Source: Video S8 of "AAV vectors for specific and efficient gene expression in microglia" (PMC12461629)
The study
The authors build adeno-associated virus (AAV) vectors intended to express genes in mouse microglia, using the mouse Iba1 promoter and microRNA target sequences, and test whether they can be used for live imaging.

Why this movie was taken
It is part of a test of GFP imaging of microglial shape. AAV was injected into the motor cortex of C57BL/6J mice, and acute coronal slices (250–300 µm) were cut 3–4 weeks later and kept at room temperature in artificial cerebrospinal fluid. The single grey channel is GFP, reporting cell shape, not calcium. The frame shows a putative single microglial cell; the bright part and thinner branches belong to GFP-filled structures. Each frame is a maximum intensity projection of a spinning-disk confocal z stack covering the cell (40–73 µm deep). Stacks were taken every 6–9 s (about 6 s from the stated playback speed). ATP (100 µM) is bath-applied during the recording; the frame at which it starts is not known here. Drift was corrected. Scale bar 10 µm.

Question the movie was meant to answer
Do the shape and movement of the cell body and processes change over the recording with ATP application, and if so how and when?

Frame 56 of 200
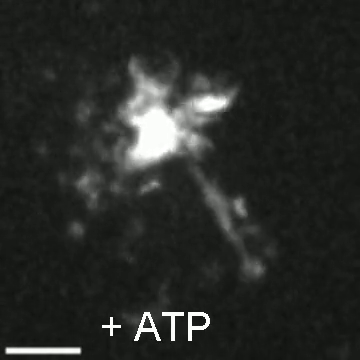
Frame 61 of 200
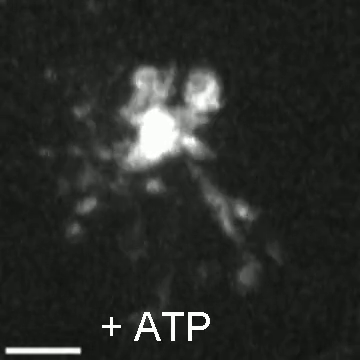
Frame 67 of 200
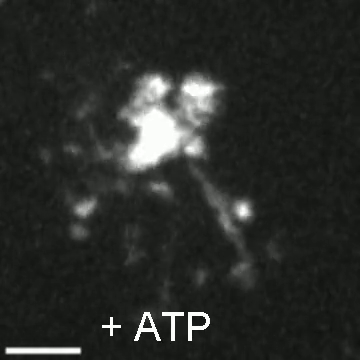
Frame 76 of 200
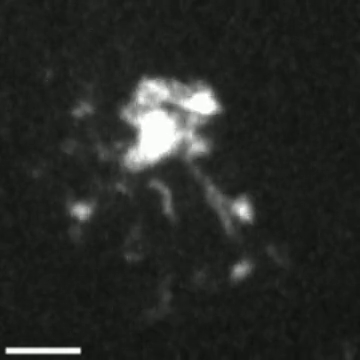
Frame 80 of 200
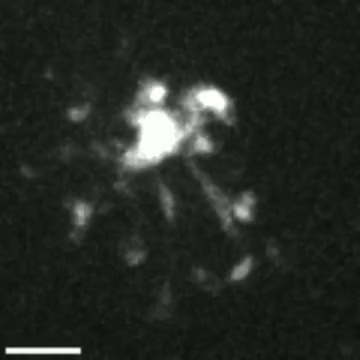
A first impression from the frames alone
The upper arm's ruffle seems to sweep twice in the same rotational direction, like a lateral actin wave. Seen: the arm is a rod pointing outward at frame 56, turns up into a ring-like head at 61-67, and arches over to the neighbouring lobe by 74-76. After parting at 80 it repeats the order: a spike points outward at 86, swings up through 89, 91 and 92, opens as a sheet at 95, and arches back over the soma at 97-98. Both sweeps go from outward, to up, to back over the soma, and follow each other by roughly 20-25 frames. The notes treat rings, arches and spikes as separate folding events. Established: Rac/PI3K-actin systems can be excitable and carry lateral or circular ruffle waves. Inference: one travelling wave around the arm's edge could make all these shapes, so ATP may shift an excitable edge into near-periodic waves. Two cycles in a projection are suggestive only.

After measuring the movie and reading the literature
Microglial ruffle swings to and fro after ATP
After ATP, one sheet-like arm of one brain immune cell swings up three times, but it also swings back and splits into sheets moving in opposite directions, so a repeating one-way wave is not shown.

The decisive tests, an actin or PIP3 reporter, inhibitors and unprojected stacks, cannot be run here, and there are three upswings of one arm of one cell. What follows is limited to that arm.

The first reader saw the arm of an ATP-treated microglial cell sweep twice from outward, to up, to back over the soma, and proposed a lateral actin wave. Upswings are real: frames 59-65, 78-86 and 87-95. The two largest rotations in the movie share a direction, near frames 58-66 and 83-91, and exceed any opposite window. That favours the first reader, but the imbalance is not beyond chance (p = 0.28).

What lies between the upswings argues against one one-way wave. After the first, the crest swings back from 39 to 25 degrees in four frames, as fast as it rose. The second does not start from an outward rod: an arch is already there and the spike grows from its foot at 84-86. At 93-95 the structure splits; the upper sheet curls over the soma while the lower sweeps the opposite way, about -22 degrees. A pair of diverging waves could still do this. Over frames 46-110, 55% of flow steps are counter-clockwise, as in a synthetic wag (55%), not a one-way wave (77%).

Spacing is irregular: peaks are 21 and 9 frames apart. A weak repeat at 24 frames, about 145 s, gives p = 0.17, while the test readily finds synthetic 24-frame movements.

In other movies, no region of three tested is significantly periodic. Directions are mixed, 42-59% counter-clockwise, but two fans in mmc5 show net clockwise rotation, -41 and -94 degrees, so directed turning elsewhere is not excluded. Rings, rods and fans also appear in mmc5 and in the paper's basal-motility figure, so the shapes are not specific to ATP. ATP probably raised the activity: this arm is quiet until about frame 45, and one mmc8 tip swings far more after ATP than before.

The best reading is irregular, reversible sheet ruffling increased by ATP, seen in projection. Actin is inference. The paper reports extension and increased motility, without a sweep. The nearest known result is the two-minute dorsal waves of cultured microglia; Rac1-driven sheets that unfurl with rotation offer a mechanism. What is left as new is a detailed view in tissue, not a new process.

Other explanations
1) Excitable lateral wave round the arm's edge, near-periodic. For: two large same-direction upswings; lag-24 bump near the roughly 2 min dorsal waves of cultured microglia; directional net in one mmc5 fan. Against: reversals, opposite lower sheet (a diverging wave pair could do this), gaps of 21 and 9 frames, p = 0.17 for period, p = 0.28 for direction. About 10%.
2) Unfurling and rotation of collapsed sheets, as with photoactivated Rac1. For: compact bright head opens into spike and sheets at 84-96. A possible mechanism within the favoured reading; not testable here.
3) Unrelated sheets at different depths superimposed by projection (40-73 um). For: two distinct sheets from 94. Against: frame-to-frame continuity in 84-92. About 12%.
4) Drift, focus or display artefact. Against: soma nearly static, long lower-right process fixed in angle. About 3%.

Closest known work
Nearest: PMC6705860 (opened, passages): cultured crawling microglia show peripheral ruffles (about 6 s period) and dorsal actin waves (about 2 min). Same: microglial ruffle waves, similar minutes scale. Differs: culture, actin waves travel inward; 6 s ruffles cannot be resolved here.
PMC8042924 (opened, passages): Rac1-driven sheets collapse to compact masses and unfurl with rotation. Differs: RPE1 cells, optogenetic.
PMC7769883 (opened, passages): wortmannin reduced microglial responses to focal ATP in slices; cites Honda 2001 for ATP-induced membrane ruffles in cultured microglia. Differs: one frame per minute, no sweep.
PMC5902610, PMC4289068 (not opened, abstract openings): recurrent or spiral circular dorsal ruffles in other cells.
PMC13296839 (opened, terms not matched): not informative on waves.
Left as new: only a 6 s view of reversible sheet swings on one arm in a slice; no new mechanism.

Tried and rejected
Polar-kymograph cross-correlation was unstable in the quiet baseline (net -94, +48 or +56 deg by centre) and dropped; it also gave net positive values in frames 84-98 at all three centres, which agrees with the second upswing. Sector edge angles saturated. Lag-24 periodicity: not significant, positive controls passed. The wag control drifted +20 deg net, so small net angles are not trusted. Direction sign-flip test not significant, low power. Searches found no report of one-way sweeping ruffles on microglia in tissue; they match titles and abstracts only.

